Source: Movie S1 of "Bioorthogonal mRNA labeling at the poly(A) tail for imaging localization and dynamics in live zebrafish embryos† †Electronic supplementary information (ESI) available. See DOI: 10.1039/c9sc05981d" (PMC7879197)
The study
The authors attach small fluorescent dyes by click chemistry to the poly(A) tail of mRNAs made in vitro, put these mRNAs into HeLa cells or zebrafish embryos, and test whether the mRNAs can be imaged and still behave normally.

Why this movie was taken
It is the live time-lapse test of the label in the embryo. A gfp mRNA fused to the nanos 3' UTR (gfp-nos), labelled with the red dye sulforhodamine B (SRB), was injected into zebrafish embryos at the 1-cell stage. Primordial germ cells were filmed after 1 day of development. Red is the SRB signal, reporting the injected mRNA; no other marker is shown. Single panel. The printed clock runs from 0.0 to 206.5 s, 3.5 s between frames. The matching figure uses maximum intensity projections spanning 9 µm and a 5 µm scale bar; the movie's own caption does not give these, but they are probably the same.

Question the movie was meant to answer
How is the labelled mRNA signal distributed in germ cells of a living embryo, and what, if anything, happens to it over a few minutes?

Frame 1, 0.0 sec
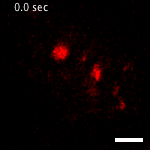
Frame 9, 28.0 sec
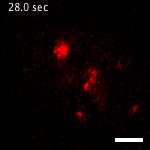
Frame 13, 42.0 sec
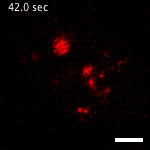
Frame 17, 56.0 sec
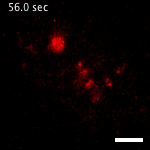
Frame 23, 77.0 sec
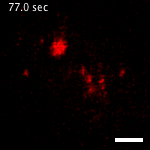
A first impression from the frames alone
A persistent diffuse SRB domain several micrometres wide, from whose edge compact foci emerge and fade. Seen: haze lies below the cluster at 0 s, beside the chain's lower body at 115-140 s and among three bodies at 150-206 s, so it lasts essentially the whole movie and travels with the chain. Foci sharpen and blur at or within it (122.5, 143.5, 182, 199.5 s). If the frames are 9 µm maximum projections, an in-range compact body should look sharp, so the haze is either outside the stack or truly diffuse. Inference: it may be a loose mRNA-rich region, many granules below resolution, perinuclear cytoplasm, or a diffuse body in equilibrium with compact ones.

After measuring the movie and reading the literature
Dim mRNA patch among moving germ-cell granules
In the one fish germ cell filmed, a faint patch of injected-mRNA dye about 3 micrometres wide lasts at least a minute and a half, and the bright spots said to arise from it look mostly like one separate body moving past, though a blurred out-of-focus granule cannot be ruled out.

Zebrafish germ cells store nanos mRNA in granules. This movie follows injected, dye-tagged mRNA in one cell at day one. The first reader saw a faint patch and proposed that compact spots emerge from it and fade. The tests that would settle it (single planes, nuclear and Vasa markers, free-dye control, another cell) cannot be run here.

What is seen: in 28 of 28 frames from 112 s onward there is a dim region of about 8 um2, core 32-52 against about 10 just outside. From frame 36 its intensity varies by 10% and its area by 15%, but both also drift down late, from 37.7 to 33.4 and from 264 to 214 px. Earlier, dim signal lies beside the chain in 16 of 16 sampled frames, but overlap prevents calling it the same object, so the whole-movie claim is unproved. Its steps do not correlate well with the large body.

The emergence claim fails for most of its cases. Three of four cited moments fit one body moving along the patch's edge; 22 of 23 hand links had a single candidate. One abrupt onset, at 150.5 s, does look like an appearance at the edge. Had its light come from the patch, patch mean should have fallen to about 19-24; it was 38.8-42.0. Small exchange remains possible in a clipped projection.

Is it a granule beyond the stack? The movie is 18 planes at 0.5 um on a spinning disk. The patch's fitted edge (1.2 px, IQR 0.92-1.63) is sharper than the in-range large body (2.4) and than a compact focus simulated under a defocus disc of the right size (2.15-2.25). Two of two vanishing bodies left no such patch. But the simulated disc reproduces the patch's radius, its edge is only modestly softer, patch flux is only somewhat above one focus, and clipping sharpens edges. I keep 0.27 for this rival. Non-specific red signal, visible as broad haze with unlabelled mRNA in Fig. 5, keeps 0.12.

The text I read and Fig. 4B do not report the patch; an inset seems to cover much of it. The nearest paper opened, Strasser 2008, describes small perinuclear granules at this age, some moving freely earlier, and germ plasm is known to disaggregate around the nucleus. A loose granule or perinuclear accumulation would be ordinary. What is left as new is one dim mRNA-dye region in one cell, of unknown composition and depth.

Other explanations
1. Out-of-range granule (0.27). For: a defocus-disc simulation reproduces the radius (7.4-8.7 px); estimated patch flux 6,300-9,600 is only somewhat above one compact focus (about 4,000-7,000); late shrinkage could be a depth change. Against: edge 1.2 versus 2.15-2.25 simulated, modest size variation (CV 0.15), and 2 of 2 vanishing bodies left no disc.
2. Non-specific red signal, autofluorescence or freed dye (0.12). For: Fig. 5 shows faint broad red in the unlabelled-mRNA control, and there is no unlabelled or free-dye control at 1 day. Against: that signal looks cell- or nucleus-sized; the authors report no non-specific signal in the 10 hpf RNAscope experiment.
3. Pool in equilibrium with the foci, the first reader's reading (0.06). For: one abrupt onset at the patch edge (f44). Against: no expected drop, and 3 of 4 cited moments fit one travelling body. A clipped maximum projection cannot exclude small exchange or supply from other depths.
4. Sequential-plane smear: 18 planes x 200 ms fill the 3.5 s interval, so fast bodies can look split or flicker. This may explain changes in the foci; it explains a steady patch less well. Not tested; it overlaps with the others.

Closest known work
Nearest opened: PMC2441585 (Strasser 2008, passages): zebrafish germ-cell granules lie around the nucleus, mostly small and uniform by 24 hpf; some (11 hpf) flow freely and others are microtubule-anchored. Same: many separate moving granules. Differs: Granulito/Vasa protein, no labelled mRNA and no dim persistent domain in the passages read. Left as new: one dim, roughly 3 um region carrying labelled nanos-3'UTR mRNA signal in one day-1 cell.
PMC7957325 (passages): germ plasm becomes disaggregated and perinuclear; a possible ordinary basis.
PMC13260924 (passages): nanos3 and dnd1 RNA kept at granule periphery (10 hpf); no micrometre-wide dim body in the passages read.
PMC12130248 (passages): Rbm24a in large perinuclear granules at 24 hpf.
PMC8414583 (passages): germplasm fragments to perinuclear granules.
Not opened, abstract only: PMC10526803 (mRNA at condensate boundaries), PMC11321996 (Drosophila nanos translation at the granule surface).

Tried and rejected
First automatic link of the left body was captured by the upper chain body: discarded, redone with hand-checked positions. Speckle persistence as evidence for many stable granules: no decay with lag, no support. Rigid link to the large body: step correlations too weak. Edge sharpness as proof against defocus: weakened by the flat-disc simulation. Bleaching: large-body sum flat at about 41,000-47,000 but partly saturated, far cytoplasm 6.1 to 3.3; it may add to the late dimming. Literature searches found no diffuse mRNA domain in day-1 zebrafish germ cells; Westerich 2023, cited by others, did not come up and was not read.

